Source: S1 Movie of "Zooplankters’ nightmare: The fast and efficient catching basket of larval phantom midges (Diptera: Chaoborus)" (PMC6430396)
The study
The authors combine high-speed video, micro-CT and computer animation to study how larvae of the phantom midge Chaoborus obscuripes, an ambush predator, use their head appendages (antennae with setae, labral setae, prelabral appendages, rhinopharynx, mandibles with bristle fans) on the water flea Daphnia pulex. They also compare undefended prey with defended prey, which grow small 'neckteeth' on the back of the head when reared near the predator.

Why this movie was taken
It is an example of the high-speed attack recordings. One wild-caught fourth-instar larva and second-instar juvenile D. pulex (clone R9, defended form) are in a miniature glass aquarium about 3 mm deep. Single greyscale view, no fluorescent marker. Recorded at 8000 frames per second; the printed clock is in seconds and runs from -0.508500 to -0.123750 (about 385 ms). No scale bar is printed.

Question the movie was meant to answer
How do the larva's head and its appendages move during an attack, in what sequence and how fast, and do the prey's neckteeth visibly touch the appendages?

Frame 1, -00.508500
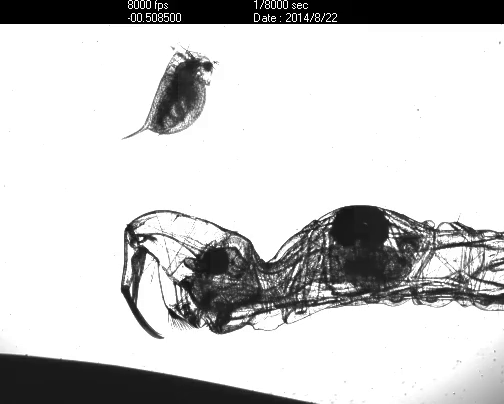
A fourth-instar *Chaoborus* larva, a nearly transparent ambush predator, waits beside a juvenile *Daphnia pulex*. The thorax carries dark, gas-filled tracheal sacs, one of the two sets with which such larvae adjust their depth without swimming (PMC5349584). From other work, they detect prey by mechanosensation (PMC7000769), and muscles then swing the trunk and head toward it. The antennae, elongated into grasping limbs tipped with long setae, should work with the labral setae and mandibular fans as a closing basket that brings prey to the mandibles. Neckteeth are thought to hamper capture, handling or consumption (PMC5575280), so the recording asks in what order these parts move and whether neckteeth touch them.

For now the larva appears to be at rest or not yet committed. The antennae hang folded from the front of the head, with their stiff setae curving down and back in front of the mouth, and the bristles near the mouthparts are held close beneath the head. The *Daphnia* is free in the water on the larva's dorsal side, only about half a head length away at the nearest point but outside the basket, so a strike would probably need the trunk to bend upward. Its neckteeth cannot be resolved at this scale. One frame cannot show whether the larva has sensed it.

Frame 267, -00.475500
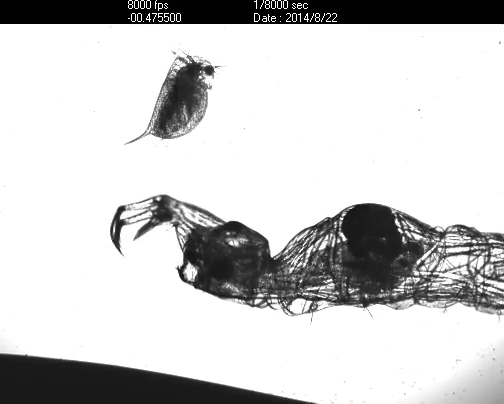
The larva commits to the strike, and its mouthparts stir before its head turns. For about 23 ms the head, antennae and mouthparts hold their resting pose, supporting the earlier reading of an undisturbed ambusher. At about -0.4853 s the fringed, probably labral plate below the front of the head and the bristles behind it begin to draw together. The eye, antennal bases and air sacs stay still for another 2 ms or so, so this is a separate movement and not a by-product of the turn; it may be the first step in freeing the mandibles.

The head starts to turn at about -0.482 s, and almost all the movement falls in the last 5 ms. The head and antennae swing up toward the prey, and by -0.478 s the larva's two eyes separate in view. With the altered overlap of the air sacs, this shows the head and trunk rolling about the long axis, so the strike is not simply an upward bend. Fast trunk and neck muscles probably drive it. By -0.4755 s a toothed mouthpart, probably the mandible, already gapes, and the antennal shafts have begun to swing forward with their setae still folded.

The *Daphnia* drifts slowly toward the larva, perhaps sinking passively, without an escape. Nothing touches it yet, so the neckteeth remain untested.

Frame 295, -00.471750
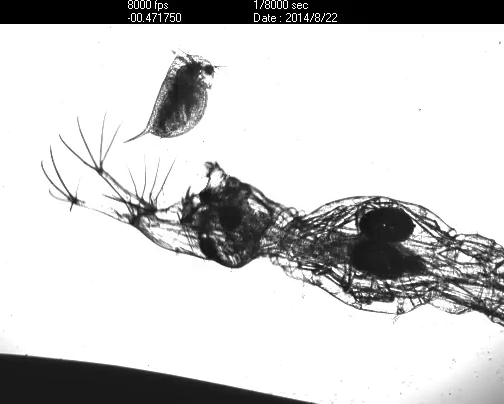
The larva rolls its mouth side toward the prey and opens the capture basket within 3.75 ms. The mouthparts, facing away from the *Daphnia* at first, turn to face it as the head rotates by roughly half a turn; most of that roll is over by -0.47325 s. The thorax follows, its paired air sacs separating in view, which supports the earlier twist and suggests the head leads. This revises the first note's prediction: rolling, more than upward bending, solves the problem of prey on the dorsal side.

Both probable mandibles gape by about -0.4740 s, so they are open before the basket is spread. The antennae already point forward at -0.47475 s with their setae still hooked; the setae begin to part at -0.4740 s and are widely spread by the end. Finer setae at the antennal bases, probably labral, are still bundled at -0.47475 s and fan out by about -0.4725 s. Muscles probably drive the unfolding, perhaps aided by body-fluid pressure.

The *Daphnia* barely moves, but its slow drift toward the larva reverses slightly, probably because the advancing head pushes water ahead of it. The nearest antennal setae approach its tail spine without clear contact, while its head points away, so the neckteeth remain untested.

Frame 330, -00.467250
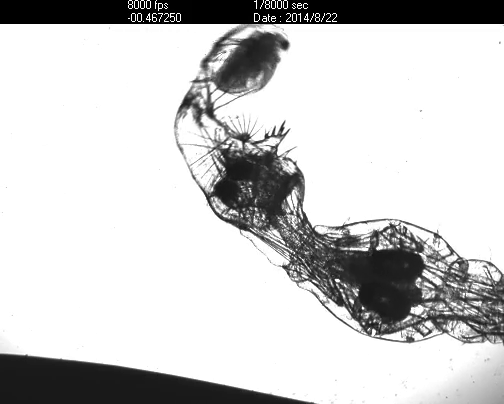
The larva now closes its basket around the prey: after the roll, the neck and front of the thorax flex toward the mouth side, driving the head at the *Daphnia*. So bending does matter, but after the roll and ventrally. The thorax shifts the opposite way, probably as recoil in free water.

The mandible, already open, turns its row of teeth toward the prey by -0.4710 s. The probable labral setae reach the rear of the carapace at about -0.4710 to -0.47025 s. The mandibular bristle fan, still bundled at -0.4695 s, is fully spread by -0.46875 s, probably closing gaps beside the mouth; it is the last part of the basket to open. At that same moment one antennal seta crosses the prey's back just behind the head, and by -0.46725 s the antennae curl along the back with several setae over the carapace.

The *Daphnia* shifts and tilts as the basket advances, most likely shoved by setae and pushed water; no swimming stroke is evident. Setae thus pass close to where neckteeth would sit. But overlap in one view is not contact, the neckteeth are unresolved, and part of the prey's head leaves the view around -0.468 s, so contact cannot be judged.

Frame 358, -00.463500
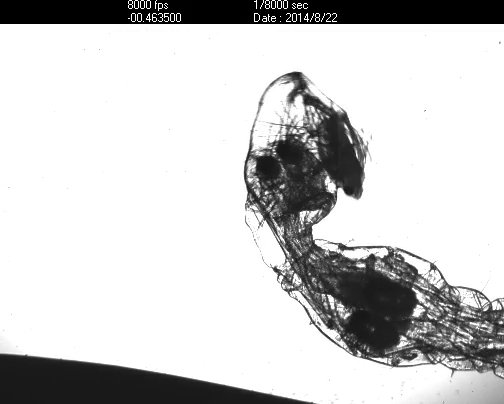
The larva completes the capture: its flexing antennae sweep the *Daphnia* in against the mouthparts. The head keeps bending toward its mouth side and is drawn back toward the thorax, but the antennae fold much further than the head turns, so they carry most of the load. The prey turns with them by roughly 100° in 3.75 ms, and the turn does not slow as it closes: about 35° falls between -0.4665 and -0.4650 s and about 50° in the next 1.5 ms. Antennal flexor muscles probably power this.

The setae bend over the prey's outer side, forming the basket's back wall. The carapace also narrows in view, so the *Daphnia* probably rolls about its long axis as setae and water push it. The mandibular teeth and fan stay spread until about -0.4650 s; the prey then covers them, so any bite is hidden.

No escape stroke is evident. The prey's rear lies toward the antennal bases, and its head, marked by the dark eye, projects past the mouth toward the larva's neck. Setae run close to its head end, but neckteeth contact still cannot be resolved.

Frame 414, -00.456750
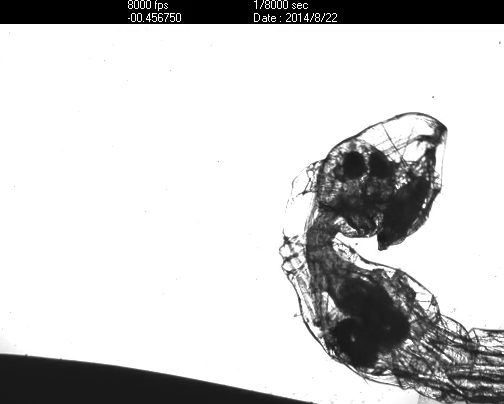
The larva now shifts from sweeping the prey in to holding it and curling. The neck and front of the thorax keep flexing toward the mouth side, turning the head by about 50° in 6.75 ms. The *Daphnia* turns through nearly the same angle, so it is held almost fixed against the mouthparts while the trunk does most of the moving. This is much slower than the antennal sweep and fairly steady, as expected of ventral trunk muscles still shortening.

The antennal setae that stuck out beyond the carapace are drawn flat by about -0.459 s, probably as the antennal flexors tighten the basket. On the outside of the bend, clear cuticle bulges away from the darker neck tissue, perhaps filled by displaced body fluid.

The prey shows no escape stroke and does not advance into the mouth, so this is restraint rather than swallowing. Its presumed head end still projects toward the larva's neck, beyond the mouth, and contact with the neckteeth remains unresolved.

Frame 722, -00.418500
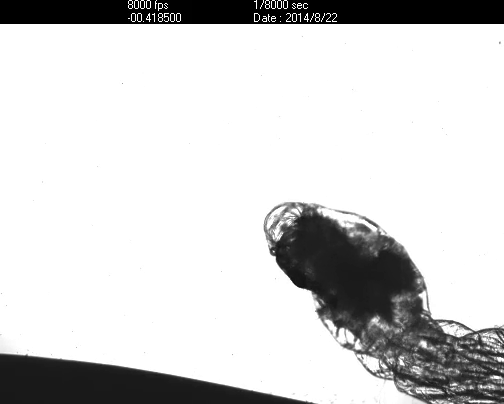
The larva finishes curling its head down against its thorax, then slowly rolls its whole front end with the prey still held. Until about -0.4508 s the neck keeps flexing toward the mouth side, bringing the *Daphnia* between the mouthparts and the underside of the thorax. This probably pins the prey from behind as well as within the antennal basket.

From about -0.444 s the folded head foreshortens and crosses over the thorax in view; by -0.4185 s part of the dark mass emerges on the opposite side. A roll about the trunk's long axis explains this better than further bending. Spread over some 25 ms, it is far slower than the strike's roll, so it may be the trunk untwisting or residual rotation damped by water, rather than another aimed movement.

The clear cuticle remains rounded over the outside of the bend, consistent with displaced body fluid. The overlapping head, prey and air sacs now hide the mouthparts, so biting, swallowing and neckteeth contact cannot be judged; no release is seen.

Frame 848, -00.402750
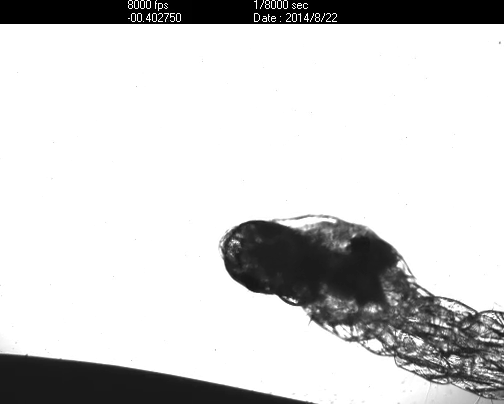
The larva keeps turning its front end with the prey still held, and now begins to bring it back in line with the trunk. Over 15.75 ms the head and thorax swing by roughly 20° and their axis becomes nearly parallel to the trunk, while the tip advances at an almost constant rate. Residual rotation damped by water should have slowed, so I now favour trunk muscles shortening, or the trunk recoiling elastically from its bend and twist.

The dark mass of head and prey gradually covers the clear cuticle at the front of the bend and forms a rounded end, while the thoracic air sacs stand out more distinctly behind it. Continued roll could produce this, but so could the neck starting to unfold; this single view cannot separate them.

From about -0.410 s a curved edge emerges beside the mass, possibly carapace or a bent appendage. No release or escape is seen, and swallowing and neckteeth contact stay hidden.

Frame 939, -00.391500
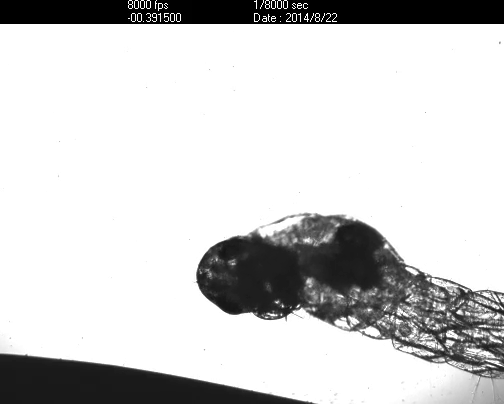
The larva keeps turning with its prey held, but front end and trunk now swing together. Over 11.25 ms the head and prey drop while the trunk behind rises, each by roughly 10°, about a thorax that stays almost in place. The bend to the trunk therefore changes little; this looks like free-floating whole-body rotation, probably driven by trunk movement out of view.

The dark mass of head and prey also separates steadily from the thoracic air sacs, and paler tissue widens between them. Roll alone should not carry the tip forward from the sacs, as seen here, so slight unfolding of the neck now seems likely, although continued roll probably helps uncover the gap.

The curved edge beneath the mass persists, with fine hairs beside it by about -0.393 s. It moves with the head, so it belongs to the head or the held prey, but its identity remains uncertain. No escape is seen; swallowing and neckteeth contact stay hidden.

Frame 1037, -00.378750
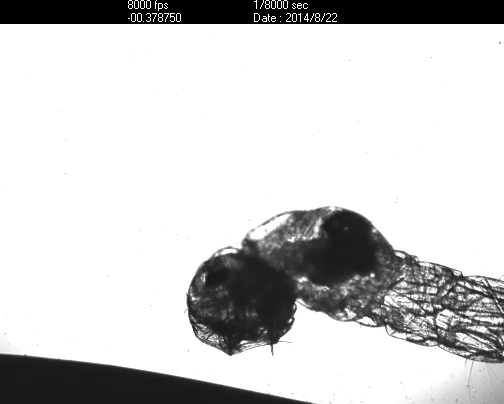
The larva keeps rolling with the prey held, and its head swings down again relative to the thorax. The line from the thoracic air sacs to the head mass tilts by a further 15-20°, while the trunk shifts upward but barely changes angle. The bend is therefore growing in view, so the whole-body rotation of the last note does not continue, and its suggestion of neck unfolding is weakened. Ventral neck muscles may be shortening again, though roll could show an existing bend more fully.

From about -0.387 s, a thin, transparent wall crossed by fine strands emerges steadily on the underside of the head mass and tapers to a point. It runs on from the head's own outline, so it is probably the clear front of the larva's head capsule coming into side view, with the antennal bases at the point. A dark patch probably marks the larva's eye. The mouthparts are therefore probably turning away from the side they faced during the strike, as expected if the roll undoes the strike's twist.

The prey itself is not separable from the dark mass; no release or progress into the mouth is seen, and contact with the neckteeth cannot be judged.

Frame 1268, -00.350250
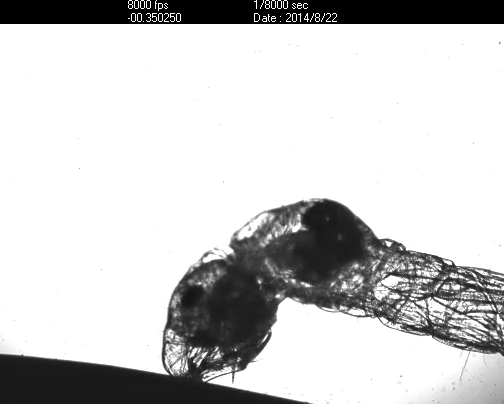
The larva keeps hold of its catch while its head rolls into a clearer side view, exposing more of the feeding apparatus. The angle between head and thorax changes little, but the head lengthens in view, mostly before about -0.3645 s, so loss of foreshortening explains this better than renewed neck flexion.

The transparent head front ahead of the eye is now well exposed, which strengthens its identification. The antennae are folded back from its tip along the mouth side, and the dark bristles beside them are probably labral setae, so the basket remains shut around the prey.

At about -0.3675 s the head tip meets the dark border and then shifts along it. If this is the aquarium wall, contact may limit further turning, though the border could merely hide the tip.

The prey probably lies within the dark mass beside the mouth; no release or swallowing is visible, and neckteeth contact remains hidden.

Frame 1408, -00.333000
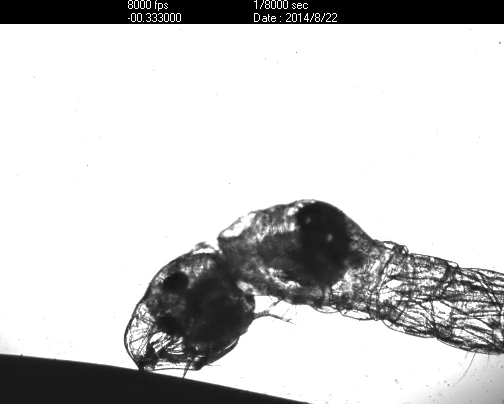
The larva starts to unfold its curled neck while keeping hold of the prey. The head's long axis swings forward by about 20° relative to the thorax, at a fairly steady rate. The head tip travels along the dark border, the neck fold opens, and the trunk hardly moves. Unlike the earlier hint of neck unfolding, this is not easily explained by roll alone. The ventral flexors are probably relaxing, helped by dorsal muscles, cuticle elasticity or a push from the wall, if the border is one.

As the gap opens, a thin branched process with fine hairs comes clear of the thorax from about -0.341 s. It is probably a swimming antenna of the *Daphnia*, and a small dark spot beside its base could be the prey's eye. Both support the earlier reading that the prey's head projects toward the larva's neck. The process turns with the head and makes no clear stroke. The neckteeth are still unresolved, and no swallowing is visible.

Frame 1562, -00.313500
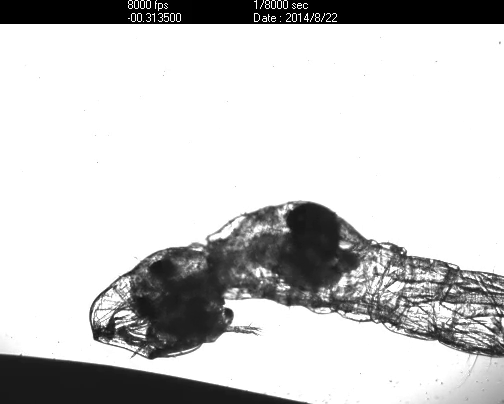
The larva keeps straightening its neck with the prey held, now without any outside support. Its head turns forward by a further 15-20° relative to the thorax, fairly steadily, while the trunk behind barely moves. The head tip clears the dark border by about -0.326 s and the turn continues, so a push from a wall cannot be its sole cause; dorsal muscles or elastic recoil of the cuticle are likelier. The changing outline of the thoracic air sacs suggests a slight further roll.

The widening gap exposes a rounded dark spot in a small projection beside the branched process, strengthening its identification as the *Daphnia*'s eye. The prey's head therefore still sticks out toward the larva's neck, with its rear nearer the larva's antennal bases. After about -0.320 s its swimming antenna tilts against the head's turn and its branches draw together. This could be a weak stroke, water drag or a turn in depth, but it frees nothing. Neckteeth contact and swallowing remain undetermined.

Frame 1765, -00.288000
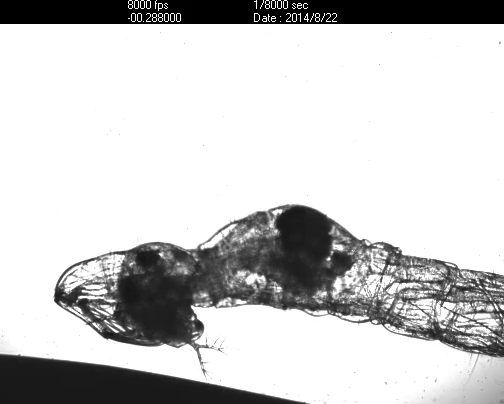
The larva keeps unfolding its neck with the prey held, but the movement is running down. The head turns forward by about another 20° relative to the thorax, now nearly in line with the trunk, and its tip advances roughly half as fast at the end as at the start. Dorsal muscles or cuticle elasticity nearing their resting length would explain that. The antennae stay folded under the head, their setae crossing the mouth side, so the basket remains closed.

The *Daphnia*'s swimming antenna now moves on its own. Its two branches lie fully together at about -0.3105 s, begin to part near -0.308 s and are wide open by -0.3045 s, and the limb then swings mouthward by more than the head turns. Drag from this turn should push it the other way, so a muscle-driven stroke is likelier and the prey is probably still alive, although elastic recoil or a turn in depth remains possible. The prey's eye stays beside the larva's neck: the movement neither frees the prey nor coincides with visible swallowing. Neckteeth contact is still unresolved.

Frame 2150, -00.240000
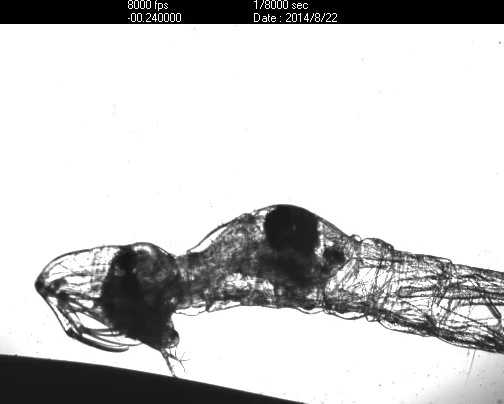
The captured *Daphnia* is alive and still beating its swimming antenna. The branches begin to close at about -0.272 s and lie together by -0.267 s, the limb almost disappears against the prey around -0.264 s, and it comes out again with its branches spread by -0.2475 s. The larva's head hardly turns meanwhile, so drag cannot explain this cycle. It also makes the closing that ended near -0.3105 s more likely to have been part of an earlier stroke, somewhat under 50 ms before this one. Antennal muscles probably drive it, but with the body clamped the stroke frees nothing.

The larva's neck extends only about 5-10° more in 48 ms, so the unfolding is nearly spent. The prey's eye moves with the head, so the grip holds. Mostly before -0.264 s, the larva's antennae swing slightly away from the head and a gap opens in front of the prey. The antennal flexors may be relaxing while the mouthparts carry more of the hold, though a slight head roll could add to the gap. No swallowing is visible, and neckteeth contact remains unresolved.

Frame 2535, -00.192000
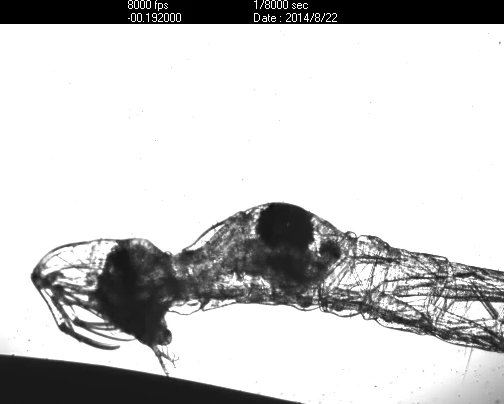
The trapped *Daphnia* completes another antennal stroke. From about -0.225 s the limb sweeps toward the larva's antennae; its branches are together by -0.213 s, and by -0.2078 s it has folded short with its setae fanned out. It then straightens with the branches still together at -0.201 s, parts them from about -0.199 s and has them spread by -0.192 s. Because the prey's rear probably lies on that side, this fits a rearward power stroke followed by a folded recovery that lowers drag.

The fold comes about 56 ms after the one near -0.264 s. The branches part about 60 ms after their last parting, against roughly 50 ms for the interval before, so the beat is sustained and muscle-driven, not a set of isolated twitches, but it may already be slowing from about 20 to 17 beats per second. Nothing yet shows that the hold has disabled this limb.

The larva's grip absorbs the effort. Its neck angle barely changes, supporting the view that unfolding is spent, while head and thorax drift forward together slightly. Its antennae stay folded, and the prey's eye remains outside at an unchanged distance from the antennal bases, so swallowing is not evident. Neckteeth contact is still unresolved.

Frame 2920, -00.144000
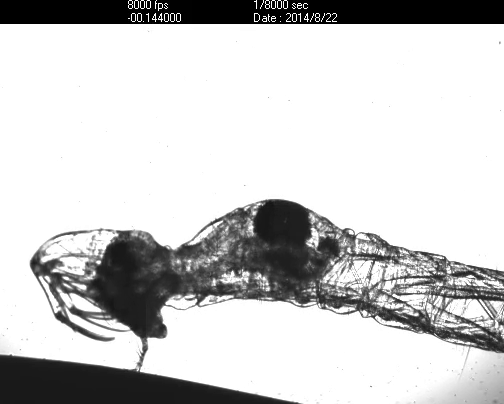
The trapped *Daphnia* keeps beating, but more slowly: its swimming antenna makes only part of one stroke in 48 ms. The branches stay spread until about -0.1755 s, draw close by about -0.158 s and come fully together only near -0.144 s, while the limb sweeps toward the larva's antennae, ending with its setae on the leading side. This sweep covers roughly 30° in some 30 ms, whereas the previous one covered a similar angle in about 12 ms, and 64 ms after the last fold the limb is still extended. Fatigue, compression or resistance from the clamped posture could slow it. So could drag of the tip on the dark border, if that is a wall; the border partly hides the tip.

The larva holds firm, lifting its head a few degrees relative to the thorax. From about -0.168 s a rounded dark patch stands out at the rear of the head beside the neck. It might be mouthpart or pharyngeal tissue shifting, but a slight head roll could also expose it. The prey's eye remains outside, so swallowing is not evident; neckteeth contact stays unresolved.

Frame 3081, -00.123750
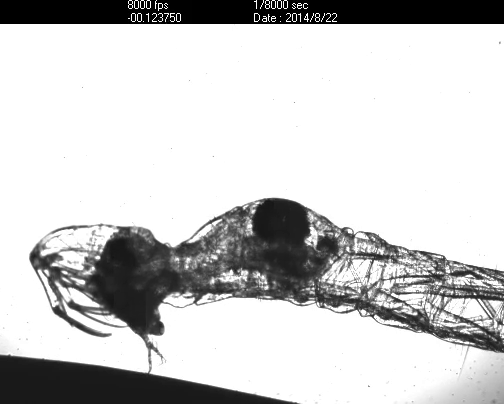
The trapped *Daphnia* completes a weaker antennal stroke and resets for another. From -0.144 s the limb swings back toward the larva's neck by roughly 20°, its branches together and the shaft bowed; the branches part from about -0.130 s and are spread by -0.125 s. The deep fold of the last two cycles does not appear, so this stroke is probably shallower, although a turn in depth could hide some of its motion. Matched partings of the branches now come roughly 50, 60 and 70 ms apart, so the beat slows step by step, from about 20 to 14 per second. Fatigue or compression could explain it, and so could the tip dragging on the border.

The larva lifts its head by only a degree or two and its antennae stay folded, while the prey's eye rides with the head, still outside the mouth. The recording thus ends with live prey held for about 340 ms after a capture that took about 20 ms, and no visible swallowing. Whether the neckteeth touched the appendages cannot be judged from this view.

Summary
The *Chaoborus* larva is an ambusher that aims with its trunk and captures with a jointed basket of head appendages. It rested until about -0.4853 s, when its mouthparts stirred. From about -0.482 s it probably used trunk and neck muscles to roll its mouth side toward prey on its dorsal side (mostly done by -0.473 s). During the roll the mandibles gaped and the antennae unfolded and spread; the neck then flexed ventrally and the bristle fan opened last. The antennae swept the *Daphnia* against the mouthparts by -0.4635 s, about 20 ms after the first movement.

The larva curled its head toward its thorax until about -0.451 s, pinning the prey, then rolled slowly back until its mouth side faced away again. From about -0.350 s the neck unfolded, probably by dorsal muscles or cuticle elasticity, and it slowed near -0.288 s. From about -0.320 s the prey's swimming antenna closed and opened repeatedly without freeing it. At the end the *Daphnia* was still held and beating, its eye outside the mouth; swallowing was not demonstrated.

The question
Partly. The order of movements is clear: mouthparts (-0.4853), roll (about -0.482 to -0.473 s), mandible gape (by -0.4755), antennae forward (-0.47475), antennal setae parting (-0.4740) and widely spread (-0.47175), labral setae spread (-0.4725) and at the carapace (about -0.4710), bristle fan spread (-0.46875), head thrust (by -0.46725). The antennal sweep turns the prey about 100° in 3.75 ms, fastest between -0.4650 and -0.4635. The later curl runs at about 7° per ms and the neck's unfolding at about 1° per ms. Without a scale bar, speeds in mm/s cannot be given.

Neckteeth contact is not answered. An antennal seta crosses the prey's back just behind the head at -0.46875, but the neckteeth are unresolved and part of the prey's head leaves the view around -0.468. Prelabral appendages and rhinopharynx could not be followed either.

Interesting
1. The captured *Daphnia* beats its antenna at intervals of roughly 50, 60 and 70 ms. The hold probably leaves this limb's muscles and nerves working while they tire or are compressed. Confidence is high for active beating and moderate for slowing, whose cause is open because the limb's tip also meets the dark border. Longer recordings could compare beat rates before and after capture, away from walls.

2. By -0.12375 s the larva's antennae stand away from the head and a clear space lies in front of the dark mass, where the prey's rear lay after capture. From -0.288 s on, the prey's eye keeps its distance from the antennal bases to within about 3%, so steady drawing-in of the whole prey is unlikely; the mouthparts may have taken over the hold. Head roll or prey rotation could also open the gap, so confidence is low. Two synchronised views continued through swallowing would decide.

3. Clear cuticle bulges outside the bent neck around -0.457 s. Displaced body fluid might fill it and help straighten the neck later. Confidence is moderate for the bulge, low for that role. Tracking haemolymph particles, or bending freshly killed larvae to test passive recoil, would help.

